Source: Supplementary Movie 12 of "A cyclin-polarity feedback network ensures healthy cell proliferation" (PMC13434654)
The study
The authors disturb cell polarity in budding yeast by mutating the lipid-binding sites of two Cdc42 activators, Bem1 and Cdc24 (bem1lip cdc24lip mutant), and examine how G1 cyclins and the cell cycle behave.

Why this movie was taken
It tests the effect of where the G1 cyclin Cln2 is in the cell. The mutant cells carry cln2-24A, with 24 identified phosphorylation sites changed to alanine, fused to sfGFP (green) and to an added nuclear export signal (NES). Magenta is Pus1-mCherry, a nucleoplasm marker; overlap looks white. Grey shows the cell outlines. Cells were arrested in G1 with alpha-factor, treated with auxin to degrade the functional Bem1 copy, and released. Panels A and B are probably two examples of the same strain; the full legend was not available. Maximum-intensity z-projections; printed clock in hours:minutes, 0:00 to 2:30, 16 frames, so about 10 min apart. Scale bar probably 5 µm, as in the matching figure.

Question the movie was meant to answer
Where is the NES-tagged cyclin over time, and do these cells form a bud?

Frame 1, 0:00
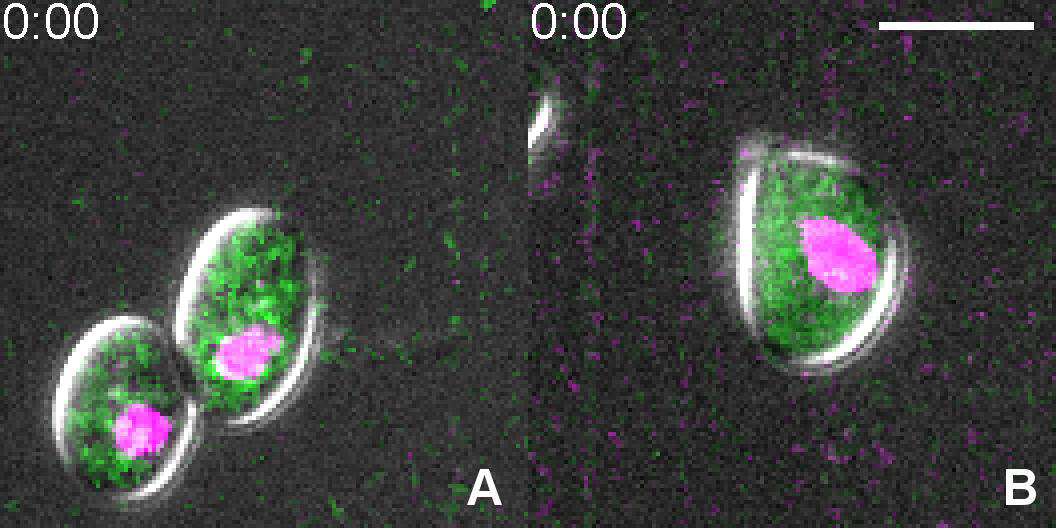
Budding yeast commits to division late in G1, when cyclins such as Cln2 activate the kinase Cdk1. Cln-Cdk1 promotes the G1/S gene programme in the nucleus and helps trigger Cdc42 activation at one cortical site, where Bem1 scaffolds the activator Cdc24. Active Cdc42 then directs actin, secretion and septins to build a bud. Here, Bem1 and Cdc24 lack their lipid-binding sites and auxin removes the functional Bem1 copy, so Cdc42 activation should be weakened. Cln2 phosphorylation promotes its destruction through SCF-Grr1, so the 24A form may be more stable. Phosphorylation also affects location: without an NES, Cln2-24A is prominent in the nucleus of unbudded mutant cells (the paper's Movie 11). The NES should push it back into the cytoplasm; the test is whether cyclin kept there can support budding.

At release, the cells look like unbudded G1 cells: each has a single compact Pus1-marked nucleus and no visible bud. The two touching cells in A may be a separated mother and daughter, and the tapered corner of the cell in B could be a remnant of a pheromone-induced projection. Cln2-24A-NES already fills the cytoplasm, with no cortical patch marking a polarity site. Paler areas over the nuclei in A may reflect some nuclear cyclin, but the projection also adds cytoplasm above and below, so complete exclusion cannot be judged.

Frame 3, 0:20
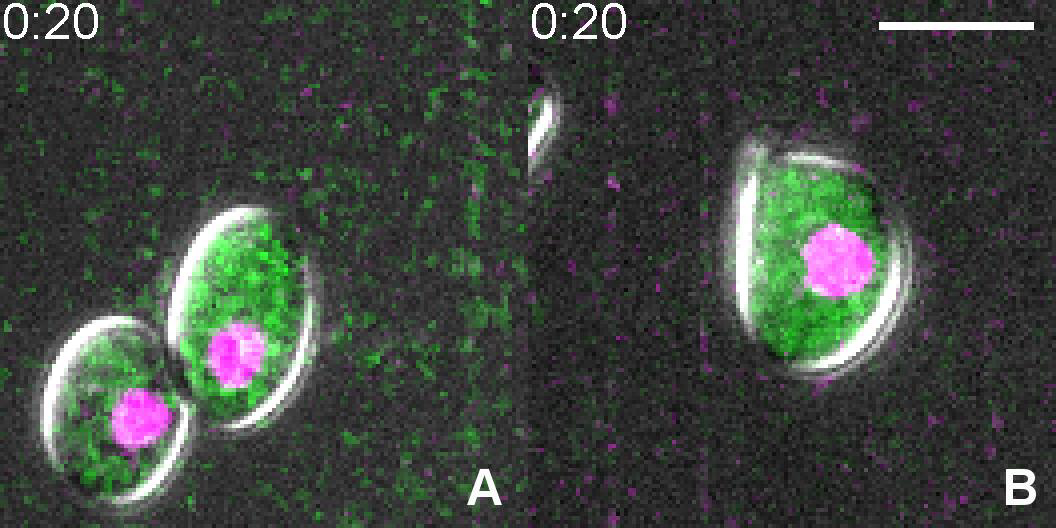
The cells are still in G1 twenty minutes after release: none has a bud, and Cln2-24A-NES remains spread through the cytoplasm with no stable cortical focus. Cyclin is therefore available before any bud is visible, but 20 minutes is too early to call this a budding failure. The cells enlarge only slightly at most, so growth gives no clear sign of a new polarized site.

The nucleus in B changes most clearly, from an elongated form tapering toward the pointed corner to a nearly round one. During pheromone arrest, microtubules normally tether the nucleus toward the mating projection; release of that pull is a plausible cause, although nuclear rotation could look similar. The nuclei in A shift and partly return, so they show mobility rather than mitosis.

The pale overlap in A is unsteady. Over the lower cell's nucleus it fades at 0:10 and returns by 0:20; over the upper cell's nucleus it matches the cytoplasm at first, then drops below it at 0:20. That gives little support for steady nuclear accumulation of cyclin. Brighter cytoplasm in the upper cell comes with a noisier background, so rising cyclin is uncertain.

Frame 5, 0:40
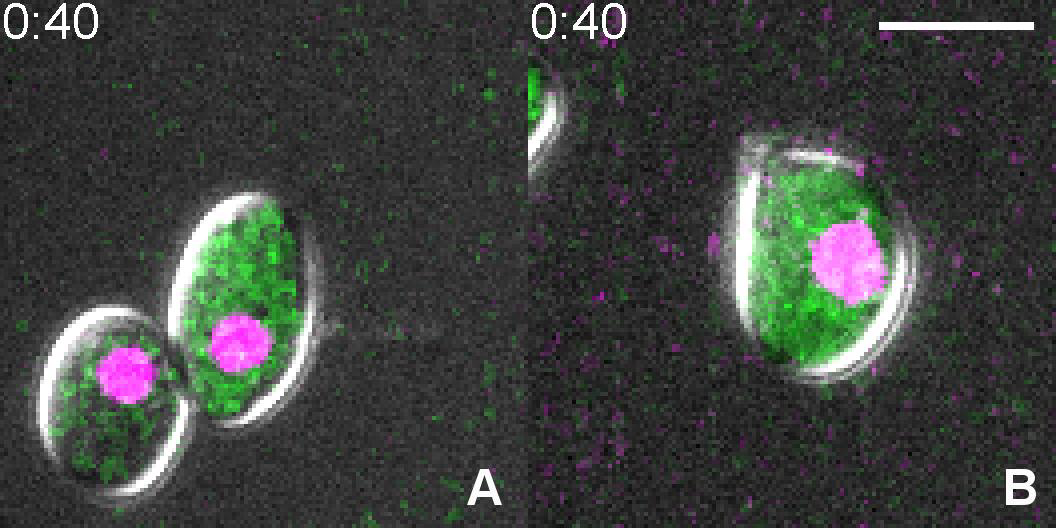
The cells still have not turned cytoplasmic cyclin into a visible bud 40 minutes after release. Cln2-24A-NES remains spread through the cytoplasm, with no lasting cortical focus. Wild-type cells in the paper's Movies 8 and 10, released by the same protocol, show buds at about 0:20 to 0:40, so a delay is becoming plausible, but it is not yet failure. The upper cell in A is slightly longer and narrower at its free end, which could be modest growth, though no neck marks a bud.

In that upper cell, the signal over the nucleus falls to half or less of the surrounding cytoplasm while the cytoplasm keeps its level. Export through the NES would produce this, although the projection still adds some cytoplasm over the nucleus.

The lower cell's nucleus moves along the cell into the half facing the neighbour, while staying round and single. Microtubules or a shifting vacuole could move it; it is not evidence of mitosis. That cell's cyclin signal is also weaker and patchier than its neighbour's, perhaps reflecting lower cyclin, with darker areas that may be vacuoles.

In B, the nucleus lies closer to the rounded side and looks somewhat larger and less regular, but remains undivided.

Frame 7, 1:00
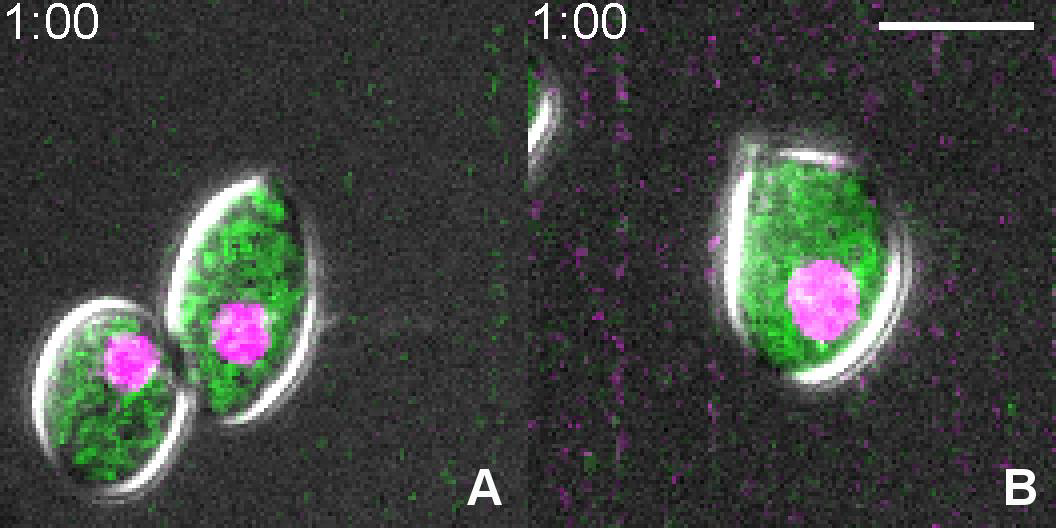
The upper cell in A is now probably growing in a polarized way, while the other two cells remain rounded off and budless. Its free end extends over both intervals and narrows to a point, with cytoplasmic Cln2-24A-NES filling the new taper. Some Cdc42-directed secretion may therefore persist there despite the weakened Bem1-Cdc24 pathway. Without a neck, this could be an early bud or broader apical growth. An old pheromone projection is a less likely origin, because this end was smoothly rounded at release. There is no distinct cyclin cap at the tip.

The lower cell's cyclin signal strengthens, so its dim state at 0:40 did not last; renewed accumulation or a change in focus could explain it. Its nucleus stays in the half facing the neighbour.

In B, the nucleus moves toward the rounded end, away from the pointed corner, and regains a smooth outline. Every nucleus remains single. Since wild-type cells in the same protocol show buds by about 0:40 (the paper's Movies 8 and 10), budding is late an hour after release, but failure is not yet established.

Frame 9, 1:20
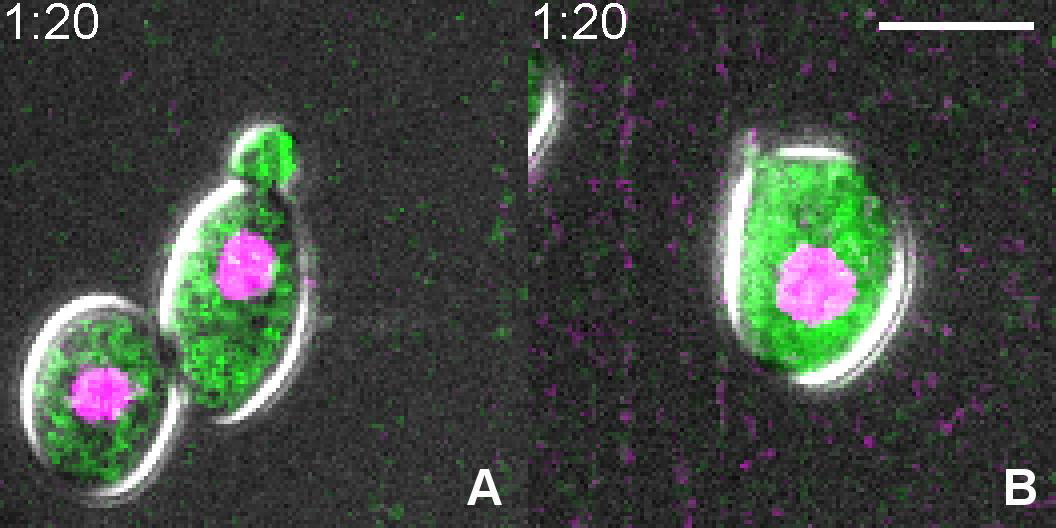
The upper cell in A has budded, so cytoplasm-biased Cln2-24A can coexist with a working polarity site even with Bem1-Cdc24 lipid binding impaired. A tiny bud emerges at the tapered tip by 1:10 and by 1:20 is a rounded bud about 2 µm wide behind a narrow neck. This settles the doubt about that taper: it led to a bud. Budding is late, as wild-type cells in the same protocol show buds at about 0:20 to 0:40 (the paper's Movies 8 and 10). The narrow neck suggests that septins have organized there, which is not labelled here.

Cln2-24A-NES fills the bud and is about one and a half times as bright there as in the mother's cytoplasm. Local enrichment is possible, but bud cytoplasm free of vacuoles could look the same. After bud emergence the nucleus moves toward the neck, probably drawn by microtubules captured at the bud cortex or neck; it remains single.

The cell in B brightens in cyclin yet stays unbudded, so more cyclin alone has not yet produced a bud. The lower cell in A is also budless, its nucleus now more central.

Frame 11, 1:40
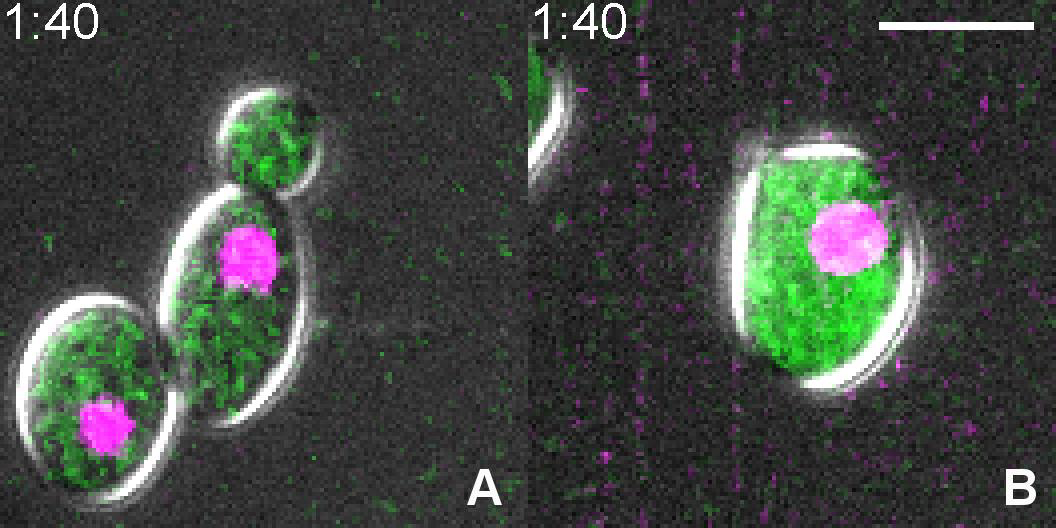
The budded cell in A now sends its growth into the bud: the bud becomes about half again as wide over 20 minutes and stays round, while the mother barely changes size. Secretion is therefore still delivered across the neck, which stays narrow. In wild-type cells, rising Clb-Cdk1 activity spreads growth over the whole bud surface; the round shape fits that switch but does not prove it.

Cln2-24A-NES is brighter toward the bud's outer side through 1:30, then patchy and more even by 1:40, so that gradient within the bud is brief. The bud as a whole stays brighter than the mother, by roughly a third to two-thirds. Both compartments dim, and the mother falls to about half its 1:20 level, perhaps because CLN2 transcription falls after G1, although dilution into the growing bud, focus or bleaching could contribute. Its single nucleus waits near the neck without entering it, so there is no sign of anaphase.

The other two cells stay budless. B keeps strong cytoplasmic cyclin while its nucleus drifts to the cell's side, making lack of cyclin an unlikely cause of its delay. The lower nucleus in A moves away from centre, without dividing.

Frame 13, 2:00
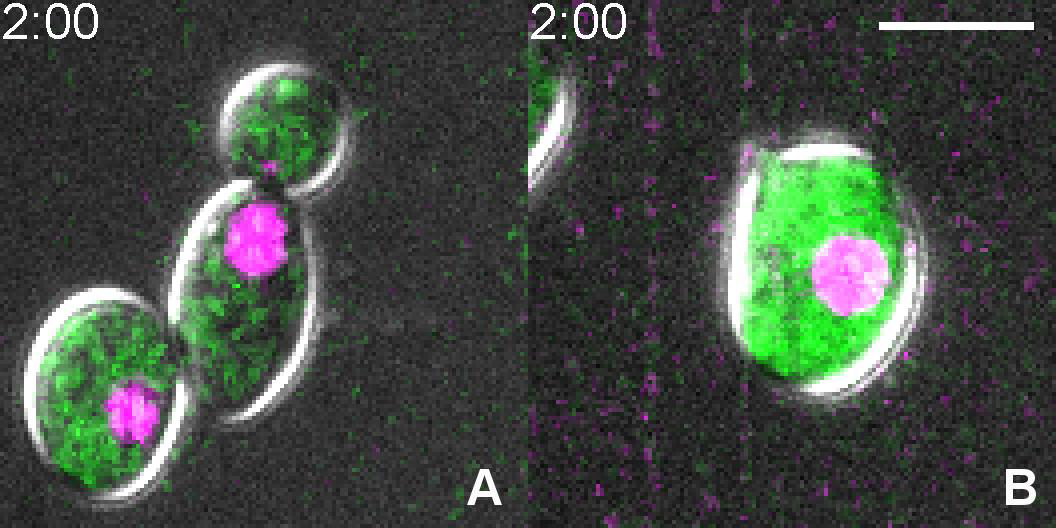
The budded cell is preparing to pass its nucleus to the daughter. The bud widens by about a fifth, a gain of roughly two-thirds in volume if spherical, while the nucleus moves up to the neck and by 2:00 stretches slightly along the mother-bud axis. A small Pus1 spot also appears just inside the bud. It could be the tip of a nuclear extension entering through the neck, pulled by dynein on bud microtubules, but one faint spot in a single frame could be noise. Anaphase is not shown, since nearly all the nucleoplasm remains in the mother. Cln2-24A-NES dims further in the bud but still exceeds the mother's; the growing bud could dilute it.

The cell in B diverges further: Cln2-24A-NES keeps brightening, yet no bud forms two hours after release. In wild-type cells, Clb-Cdk1 shuts off CLN2 transcription after G1, so the rise may mean this cell has not made that switch, though a slowly degraded protein could also simply accumulate. Its nucleus becomes round and drifts back toward the rounded end.

The lower cell in A also stays budless, its nucleus shifting toward the neighbour's side. Under the same perturbation, budding clearly varies between cells.

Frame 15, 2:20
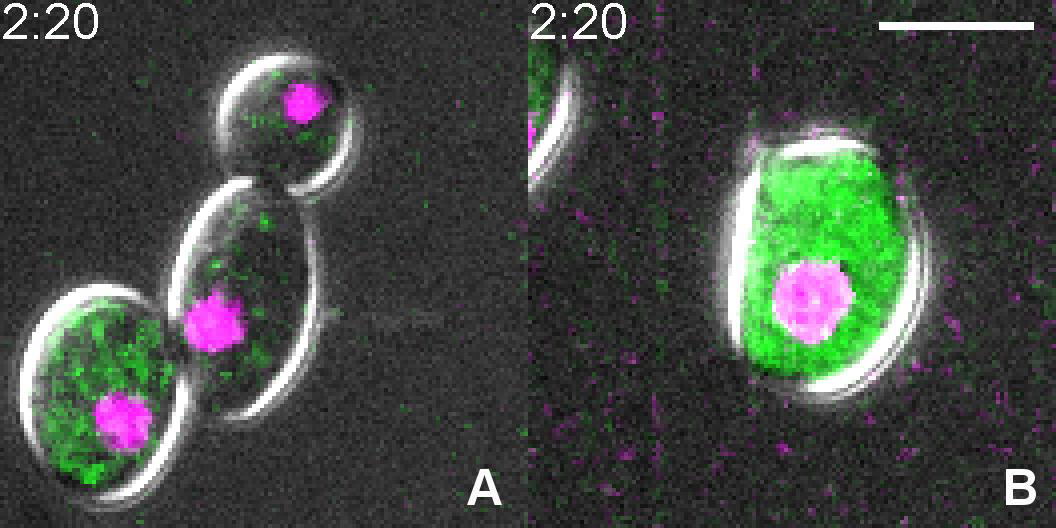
The budded cell in A carries out anaphase, showing that this cell can finish the nuclear cycle that followed its delayed bud. By 2:10 Pus1 marks a nuclear mass in the mother and a smaller one in the bud; by 2:20 they lie roughly 8 µm apart, deep in their compartments. Such separation fits full spindle elongation in yeast's closed mitosis. It also supports the 2:00 spot as nucleus entering the bud. Cytokinesis is not visible.

Cln2-24A-NES falls to a faint remnant in both mother and bud, while the touching budless cell keeps its signal, making bleaching or a general focus shift unlikely. The bud barely grows, so dilution cannot explain it; probably CLN2 transcription is off and the 24A protein still turns over.

B remains budless with one nucleus, which drifts toward the rounded end, and abundant cyclin that no longer clearly rises. The lower cell in A also stays budless. High cyclin thus persists with the failure to bud.

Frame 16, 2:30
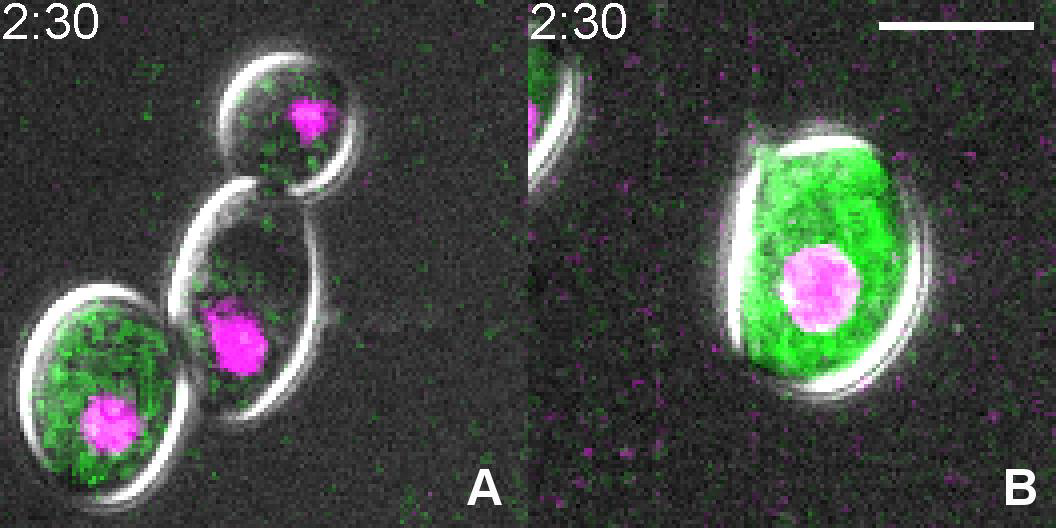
The divided nuclei in A's budded cell have stopped moving apart: they remain roughly 8 µm from each other, as at 2:20, so anaphase elongation is probably over. Both masses are irregular, and the mother's trails a dim extension. This could be a nuclear envelope still relaxing after the stretch, or a nucleolar lobe with little Pus1. Mother and bud still touch at the neck, so cytokinesis cannot be judged. Cln2-24A-NES stays faint in both, with no sign of a new G1 rise.

The other two cells end the movie budless, each with one nucleus and cytoplasmic cyclin; B's nucleus moves back toward the cell's middle. They have not stopped growing: since release B has gained roughly 80% in volume and the lower cell in A about half, with no bud to receive that growth.

Across the movie, then, abundant cytoplasmic Cln2 was not sufficient for timely budding: one of three cells budded, late. High cyclin may partly be a consequence of staying in G1. The signal over B's nucleus stays below its cytoplasm, whereas an unbudded Cln2-24A cell without the NES is brighter in the nucleus (the paper's Movie 11). The NES thus appears to shift the balance to the cytoplasm, though some nuclear cyclin remains possible; its effect on budding needs more cells.

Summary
Late in G1, Cln-Cdk1 helps activate Cdc42 at one cortical site, and active Cdc42 directs secretion and septins to build a bud. Here Bem1-Cdc24 lipid binding is impaired, while Cln2-24A, which gathers in the nucleus of unbudded mutant cells (the paper's Movie 11), carries an export signal. All three followed cells leave pheromone arrest unbudded, with Cln2-24A-NES spread through the cytoplasm and no lasting cortical focus (0:00-0:40).

The upper cell in A extends its free end by 1:00, shows a tiny bud at 1:10 and a clear neck at 1:20. Growth then goes into the bud. The nucleus reaches the neck around 2:00 and separates into mother and bud by 2:10-2:20, while cyclin falls to a faint remnant; cytokinesis is not shown.

The lower cell in A and the cell in B stay budless and mononucleate to 2:30. Both keep growing all round, the lower cell by about half in volume and B by roughly 80%, and B accumulates strong cyclin, so growth and cyclin supply continue without organising a bud.

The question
The movie answers partly. Cln2-24A-NES is mainly cytoplasmic in all three cells. Over the upper cell's nucleus it matches the cytoplasm at 0:00-0:10, then drops to half or less by 0:30-0:40; over B's it stays below the cytoplasm. Without the NES, an unbudded Cln2-24A cell in Movie 11 is up to about twice as bright in the nucleus, so the tag appears to work. Some nuclear cyclin remains possible, because the projection superimposes cytoplasm. The new bud stays brighter than its mother from 1:10 to about 2:00; the signal is nearly lost from both by 2:20 and is high in B (2:00-2:30).

One of three cells buds, at about 1:10 (clear at 1:20), against 0:20-0:40 in wild-type cells of Movies 8 and 10; the others have not by 2:30. Cytoplasmic cyclin is therefore compatible with budding but did not guarantee it. Whether the NES improves or reduces budding needs more cells with and without it.

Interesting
1. The budded cell's Cln2-24A signal is already falling by 1:30, halves in the mother by 1:40 and is mostly gone by 2:20, around anaphase, while its neighbour keeps its own. The 24A protein probably still turns over once transcription falls. Export may even speed this: in other work, exported G1 cyclins were less stable (PMC5221467). I am fairly sure of the loss, less of the cause. A cycloheximide chase, with and without the NES and Grr1 or Cdc4 activity, would test it.

2. The bud forms at the end away from the neighbour. If these are haploid siblings, axial budding would favour the end near the last division. A touching wild-type pair in Movie 8 also buds at its far ends, so this choice is not special to the mutant. Cells there with a visible projection bud away from it, which argues against reuse of a projection site. Confidence is moderate; track Spa2 or Cdc42-GTP from arrest onward, stain bud scars, and delete RSR1.

3. B's nucleus is larger than those in A and stays single despite abundant cyclin. B is also a bigger cell, so scaling of nuclear to cell volume, well documented in fission yeast (PMC9410708), may explain the size without higher ploidy. The cell could be in prolonged G1, or past Start and held by the Swe1 morphogenesis checkpoint. Confidence is low. Whi5 localisation, a replication marker, DNA content and SWE1 deletion would separate these.

